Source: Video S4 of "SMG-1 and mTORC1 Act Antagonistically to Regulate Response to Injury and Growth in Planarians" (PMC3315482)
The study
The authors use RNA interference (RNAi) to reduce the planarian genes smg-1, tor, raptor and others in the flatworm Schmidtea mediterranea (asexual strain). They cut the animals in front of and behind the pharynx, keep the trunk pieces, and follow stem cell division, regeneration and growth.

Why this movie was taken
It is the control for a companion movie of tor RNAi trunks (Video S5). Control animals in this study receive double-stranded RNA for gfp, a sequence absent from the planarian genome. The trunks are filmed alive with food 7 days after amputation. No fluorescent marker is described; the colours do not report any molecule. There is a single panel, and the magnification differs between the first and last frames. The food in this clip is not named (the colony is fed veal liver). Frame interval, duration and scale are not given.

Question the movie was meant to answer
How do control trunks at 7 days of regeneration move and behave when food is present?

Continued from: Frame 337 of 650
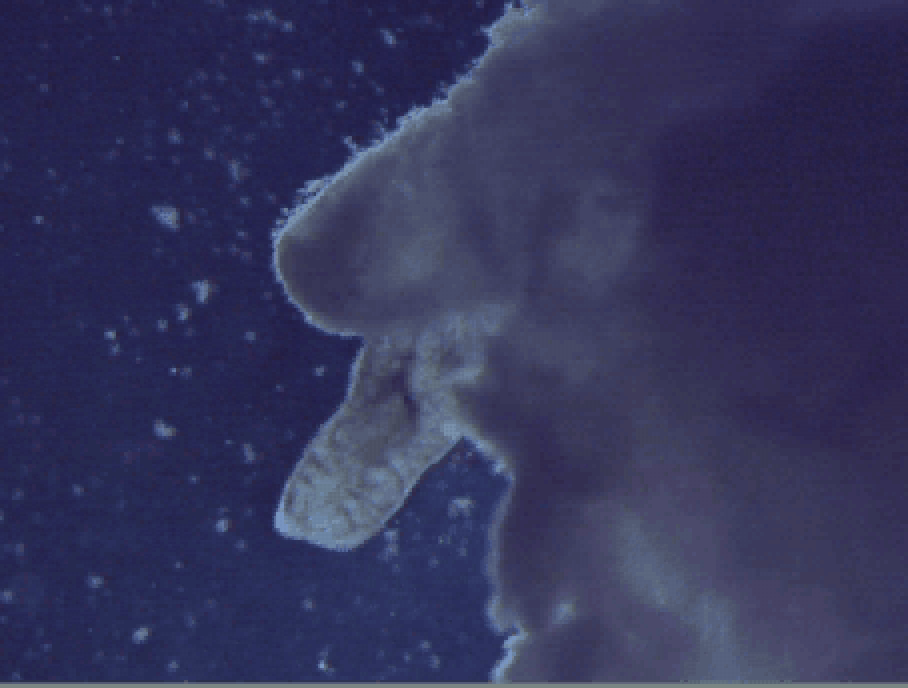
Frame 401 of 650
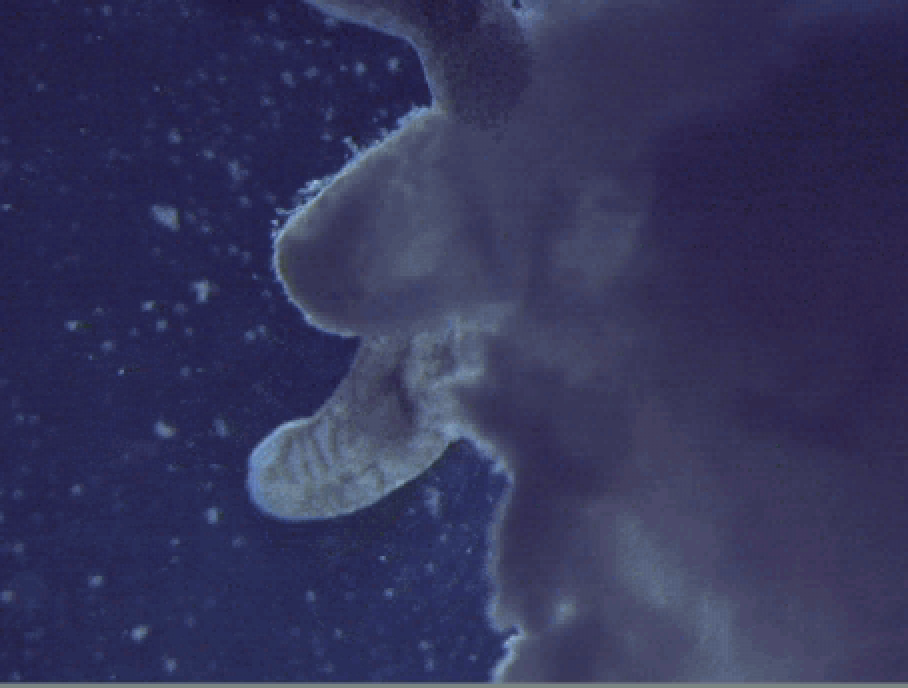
A second smooth-ended body, probably another trunk, glides into view and reaches the food beyond the bump. It enters over open water with a broad, even, pale front, set off by a fairly sharp boundary from the darker, mottled body behind. The flank of the same animal has only a narrow pale rim, so edge glare alone does not explain the front. Planarian blastemas look pale because new tissue lacks pigment, and a pale region at the leading end is probably a head blastema. The animal turns, its body passes along the edge of the view, and its front then bends onto the food. Chemical cues may have drawn it there, though chance contact is possible. No eyes are resolved in the part seen.

The first trunk makes a full sweep about its anchored base. Its free end swings about 30 degrees away from the bump while rounding, probably as circular fibres squeeze it, then reverses and curls well past its starting position toward the bump. Parallel dark lines crowd on the concave flank and are weaker on the outer side; they had faded while the end was rounded. This favours wrinkling or squeezed gut branches over fixed pigment.

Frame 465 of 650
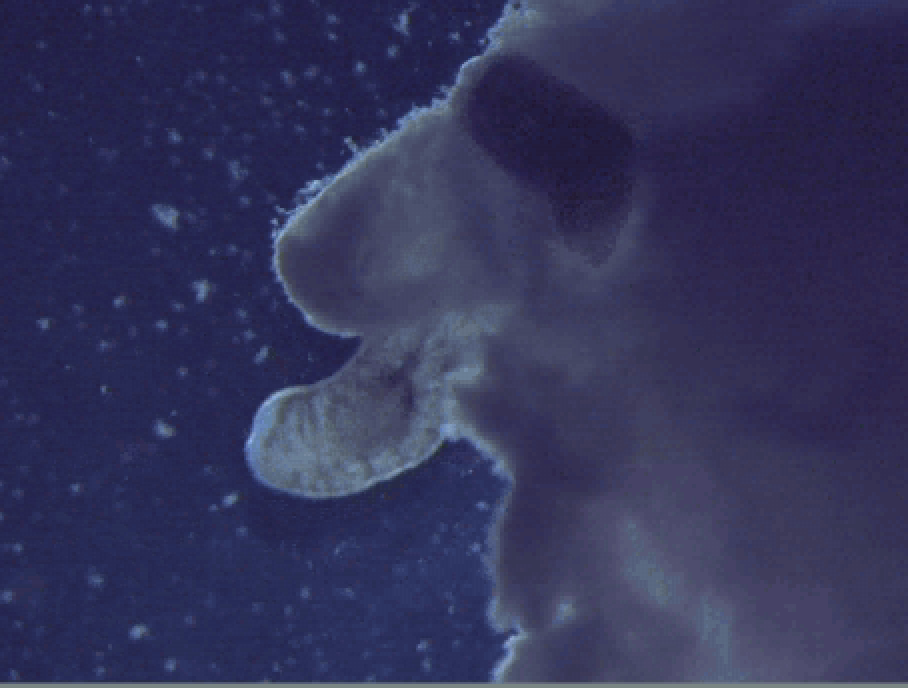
The second trunk crawls fully onto the food, then stops and searches with its front. Early on it travels with its body straight and its form nearly constant, which fits gliding on ventral cilia. Once its rounded rear reaches the food's edge, the rear nearly holds its place. The front then bends deeper into the food, making a C-shaped body, and late in the interval swings back toward the first trunk as a narrower tip. Longitudinal fibres probably drive the bends, while circular fibres could narrow the tip. This makes an attraction to food more likely than chance contact. The leading end is probably the head, since planarians normally glide head-first, but no eyes are resolved.

The first trunk, still anchored, uncurls away from the bump, then bends back, curling sharply at the end. Its dark lines fade as the inner flank opens and return when it shortens, strengthening the wrinkle or squeezed-gut reading. Neither animal shows a pharynx, so ingestion is unproven.

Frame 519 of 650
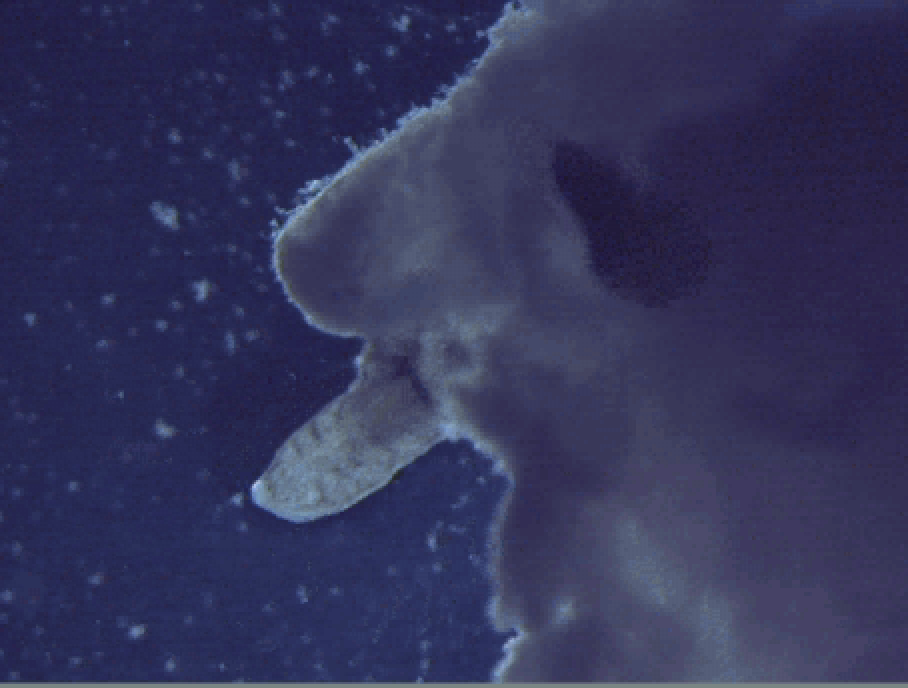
The first trunk uncurls and swings its free end away from the bump, still anchored at the notch. The bump-facing flank opens first as the tip flattens and dents. The body then straightens, and the tip draws into a corner on that flank before narrowing to an off-centre point. Longitudinal fibres along the bump-facing flank probably relax while the opposite flank shortens, and circular fibres narrow the tip.

The dark cross-lines fade as the curl opens, as before, but a few short ones return on the bump-facing flank once it is no longer concave. Wrinkling alone therefore explains them less well, and gut branches may contribute. In the covered tissue a rounded pale patch with a darker centre becomes clearer beside the sharpened slit, but it could be a fold and is not identifiable as a pharynx.

The second trunk resumes travel, straightening and drawing its rear off the food's edge. Its visible outline shrinks, then lengthens farther in, so it may be contracting and extending, or passing partly under food. It has not settled to feed.

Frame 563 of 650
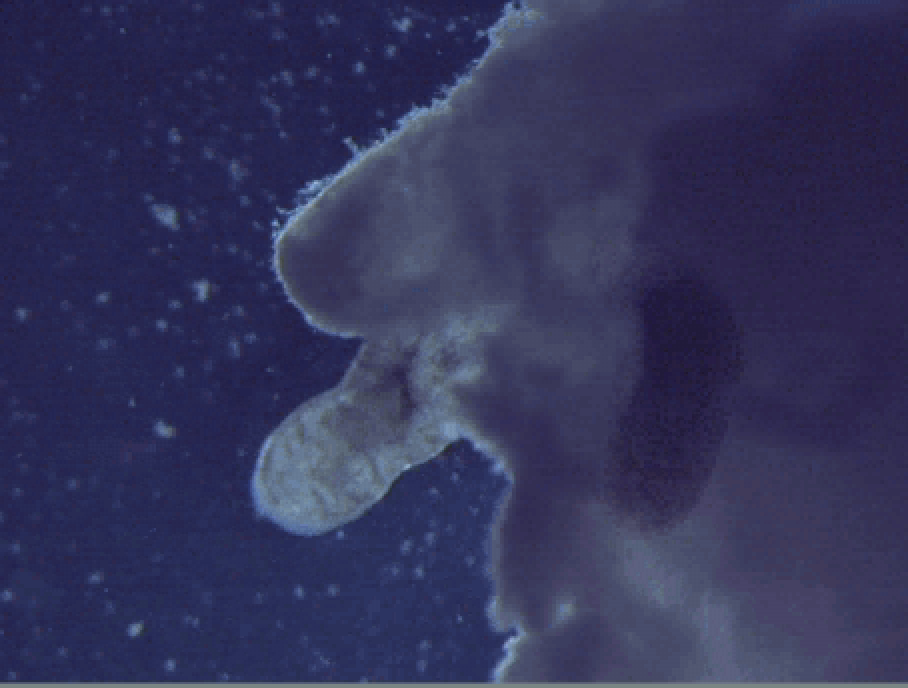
The second trunk resumes sustained gliding over or under the food. It moves past the first trunk's anchorage by more than half a body length, bends midway as its leading end turns, then straightens with its rear following. Steady travel without a visible contraction wave fits ventral cilia for propulsion and unequal longitudinal contraction for steering. It still has not settled, so food contact alone does not hold these animals in place.

The first trunk stays anchored while its pointed tip quickly rounds and reaches out. It then swings roughly 10 degrees back toward the bump as it shortens by about a sixth and swells into a knob with a waist on the bump-facing flank. It later re-extends slightly and turns away from the bump by a similar amount as the opposite flank indents, probably through local longitudinal and circular contraction. Short dark lines persist on the convex bump-facing flank, further favouring gut branches over wrinkles alone. Late on, the rounded patch in the covered tissue opens into plain mottling, so it was probably a fold, not a pharynx. Prolonged anchorage beside a roaming neighbour makes feeding more plausible, but ingestion remains unseen.

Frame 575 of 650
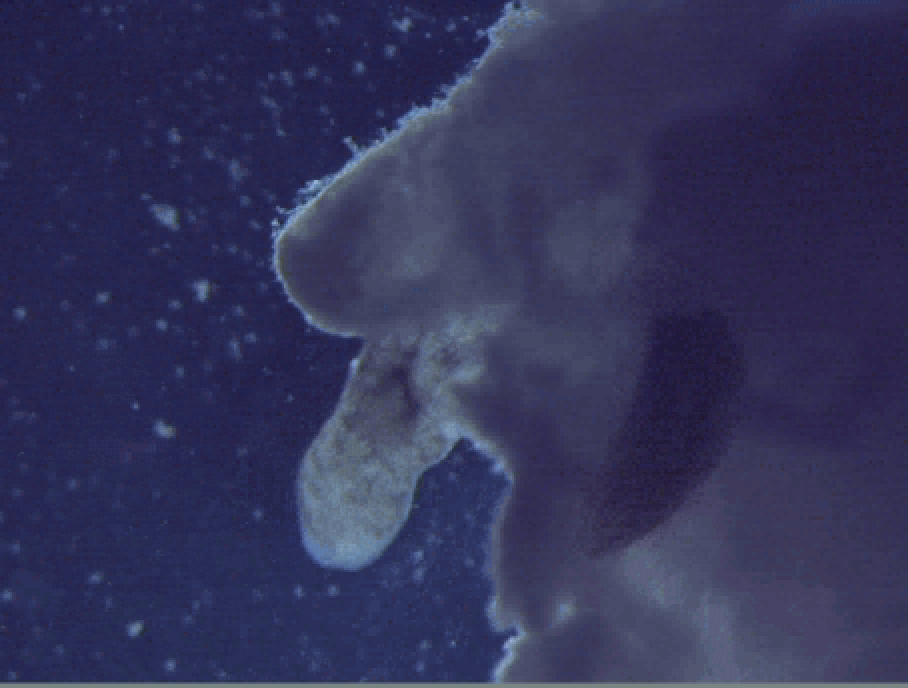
The first trunk swings its free end about 25–30 degrees away from the bump, toward the opposite food margin, while its base and slit stay fixed at the notch. Most of the turn comes early, followed by slower straightening and slight extension as the knob slims and its bump-facing waist smooths out. Longitudinal fibres on the bump-facing flank probably relax while the opposite flank pulls near the base, where the bend deepens; circular fibres could help lengthen the end.

The dark cross-lines fade, including on the bump-facing flank as it lengthens, so they again follow local shortening. Crowded gut branches or wrinkles both still fit. A pale cap reappears at the extended tip: thin, lightly pigmented tissue, possibly blastema, could show better in this posture, but edge glare remains an alternative.

The second trunk glides on slowly, its rear following. Late on, its blunt leading end tapers and turns toward the food's margin, probably searching. It still has not settled, and no pharynx is visible in either animal.

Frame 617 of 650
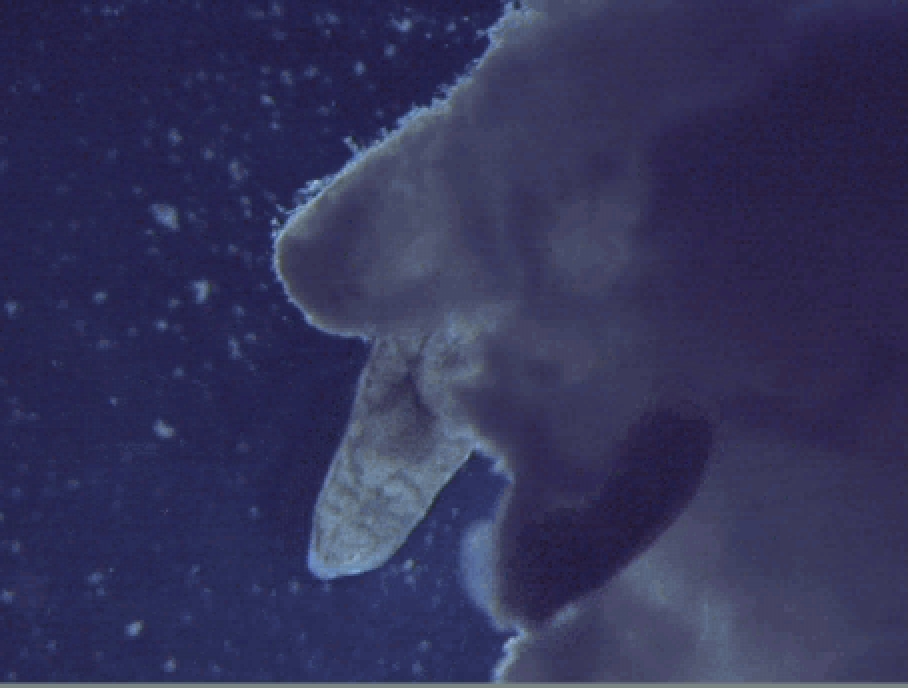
The second trunk glides to the food's margin and, late on, pushes a rounded leading end into open water beside the first trunk. Its rear follows while the body straightens and slims, then bends as the front turns. Ventral cilia probably drive this travel, with longitudinal muscle steering it. It still has not settled to feed. The emerging end is pale and unmottled, as it was when this animal first came into view, so the pale tissue sits at the leading end on two separate views. This supports an unpigmented head blastema, though the end is blurred here and no eyes are resolved.

The first trunk stays anchored. Its free end swings roughly 15 degrees toward the bump and squares off, draws into a corner on the flank away from it, and rounds again. It then swings quickly away from the bump and tapers to a point on the opposite, bump-facing side, so local contraction has shifted across the tip. Its narrow pale cap vanishes when the tip squares and returns when it rounds, suggesting thin tissue that spreads and folds. Dark lines appear with squaring but persist through re-extension, so local shortening alone does not explain them. Neither pharynx is visible.

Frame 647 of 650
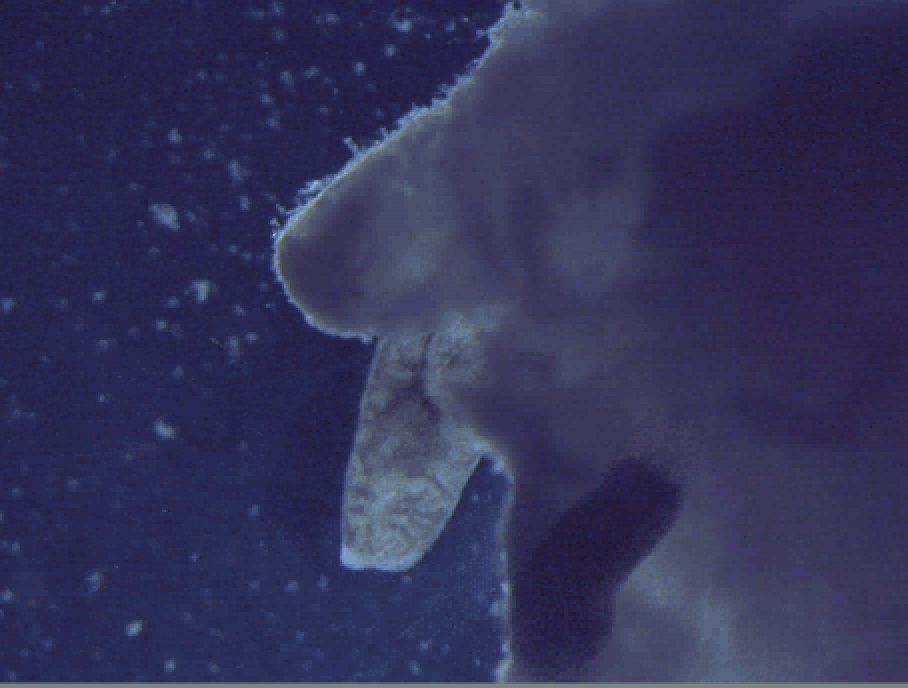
The second trunk steers back to the food instead of leaving it. Its front first bulges farther into the water, then slides along the margin away from the first trunk and slips back within the food's outline, while its rear keeps advancing. This is a turn, not a reversal, and fits ciliary gliding with longitudinal muscle shortening one flank; food cues probably guide it. The front looks pale over water but dark against the food, so the background affects how it appears. Background alone is not enough, though: when the animal first arrived, its front was pale and its body darker over the same open water. A pale head blastema remains the best reading, without eyes to confirm it.

The first trunk, still anchored, swings its free end away from the bump early, then holds its direction while the pointed tip rounds, squares, dents and flattens through local contraction. Branching dark lines strengthen as it squares. The narrow pale cap now persists, so squaring does not always hide it.

Near the clip's end, these controls show active muscle, gliding and repeated food contact; ingestion and restored eyes remain unseen.

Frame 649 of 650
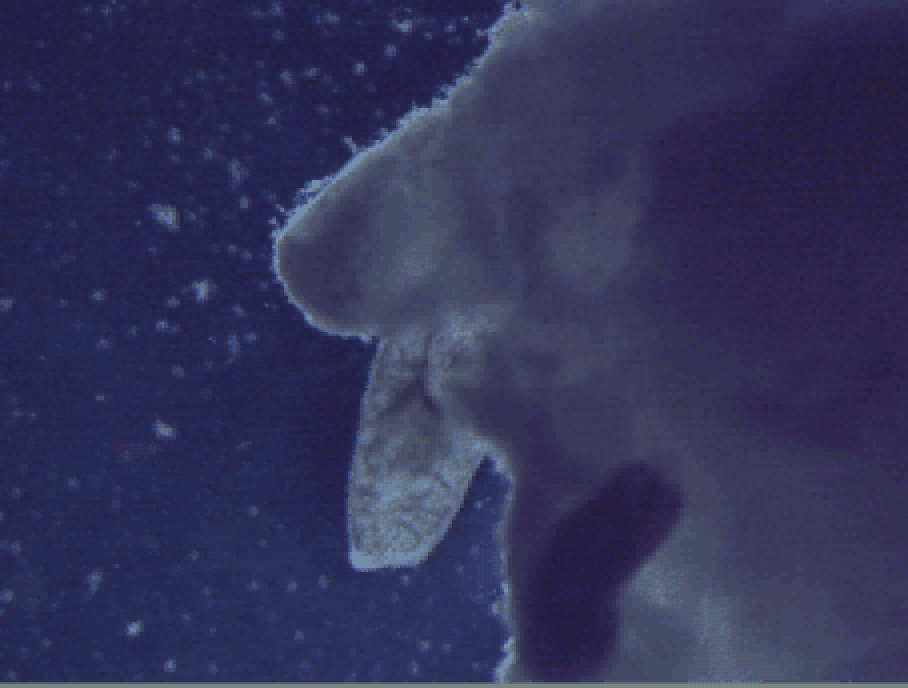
The first trunk hardly moves. Its free end may have drifted a degree or two farther from the bump while its base stays at the notch, which would continue the slow bend of the frames just before and need only slight shortening of longitudinal fibres on the inner flank. The tip keeps its squared, corner-bearing shape and nearly the same length. The slit looks crisper and the dark branching lines weaker, but the whole picture changes in sharpness at once, so this says nothing about the tissue.

The second trunk stays within the food's outline, its body creeping forward slightly at most with little change of form, as expected for ciliary gliding.

The clip therefore ends with one control anchored and bent and the other roaming over or under the food. Both have working muscle, and sustained travel in the second suggests working cilia. The second trunk's pale leading end suggests a head blastema, but no eyes became visible, so how far the head has been restored cannot be judged. Feeding is plausible for the anchored animal, but no pharynx or ingestion was seen.

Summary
A planarian trunk rebuilds its lost ends from neoblasts while its remaining tissue is remodelled. Planarians glide on ventral cilia and steer with body-wall muscle [PMC4744845]; on sensing food they protrude a pharynx through a ventral opening [PMC3985184]. From frame 1, the first trunk lies partly covered at a notch in the probable food, and it stays there throughout. Magnification rises about threefold between frames 39 and 59 and explains most apparent growth in that interval; before and after, it is steady. From about frame 60 the free end repeatedly shortens, swells and extends, then sweeps from side to side (frames 195–337). It curls tightly by frames 401–465, uncurls by 519 and ends bent the opposite way at 649. Longitudinal fibres probably shorten and bend it, while circular fibres narrow and extend it. Dorsoventral fibres, abundant at planarian tips and margins [PMC4744845], could help dent and flatten the tip.

A second body, probably another trunk, enters with a broad pale front (341–349), reaches the food by 401, crawls over or under it, pauses to search, then glides on. Between frames 575 and 647 it pushes the pale front into open water and turns back. Its steady travel suggests ciliary propulsion.

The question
The movie answers partly. Near food, control trunks move actively but differently. One stays anchored while its free end bends, extends and reshapes. The other reaches the food (by 401), pauses and searches (401–465), glides on (519–617) and steers back from the margin (617–647). Its return suggests attraction to food, but one turn by one animal cannot exclude chance or edge-following.

Prolonged anchorage fits feeding, but no pharynx or ingestion is visible. The second trunk's pale front suggests a head blastema; no eyes are resolved, so how complete the head is cannot be judged. In another planarian, *Girardia dorotocephala*, only 20–30% of animals fed 5–7 days after losing the head [PMC8662385], so one trunk anchoring and one roaming need not be odd at this stage. In companion Video S5, a tor RNAi trunk reaches and crosses food, leaves and later returns; its caption says tor RNAi trunks are attracted but cannot eat. The sampled views show no comparable anchorage, and the ends of that trunk lack a broad pale front. This fits the caption's statement that no blastema had formed, but one animal per condition is not a comparison of rates. Without frame timing or scale, speed is unknown.

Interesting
1. One trunk stays anchored while its neighbour roams. They could differ in hunger, pharynx attachment or recovery of food sensing, or one could be passively held under the food. I am confident of the difference, not its cause. Filming from below with dyed food, across many trunks and with a no-food control, would test this.

2. The first trunk's dark branching lines often strengthen when tissue shortens (the curl by frame 401, the squared tip by 647), but not always (617). Gut branches may crowd together, or the body wall may wrinkle. I am moderately sure of the association. Labelling the gut lumen with dyed food and filming contractions would separate these explanations.

3. The two trunks' exposed ends look different. The second trunk's front is evenly pale over a broad zone while its flank, over the same water, has only a narrow rim (frame 345), so unpigmented head blastema is likely. The first trunk's pale cap is narrow and comes and goes with posture (277, 593, 611, 649), so it could be blastema, thin flattened tissue or edge glare, and that end could be head or tail. Higher-resolution imaging of the same animals, followed by staining for regional markers, neoblasts and their progeny, could identify each end and its tissue.

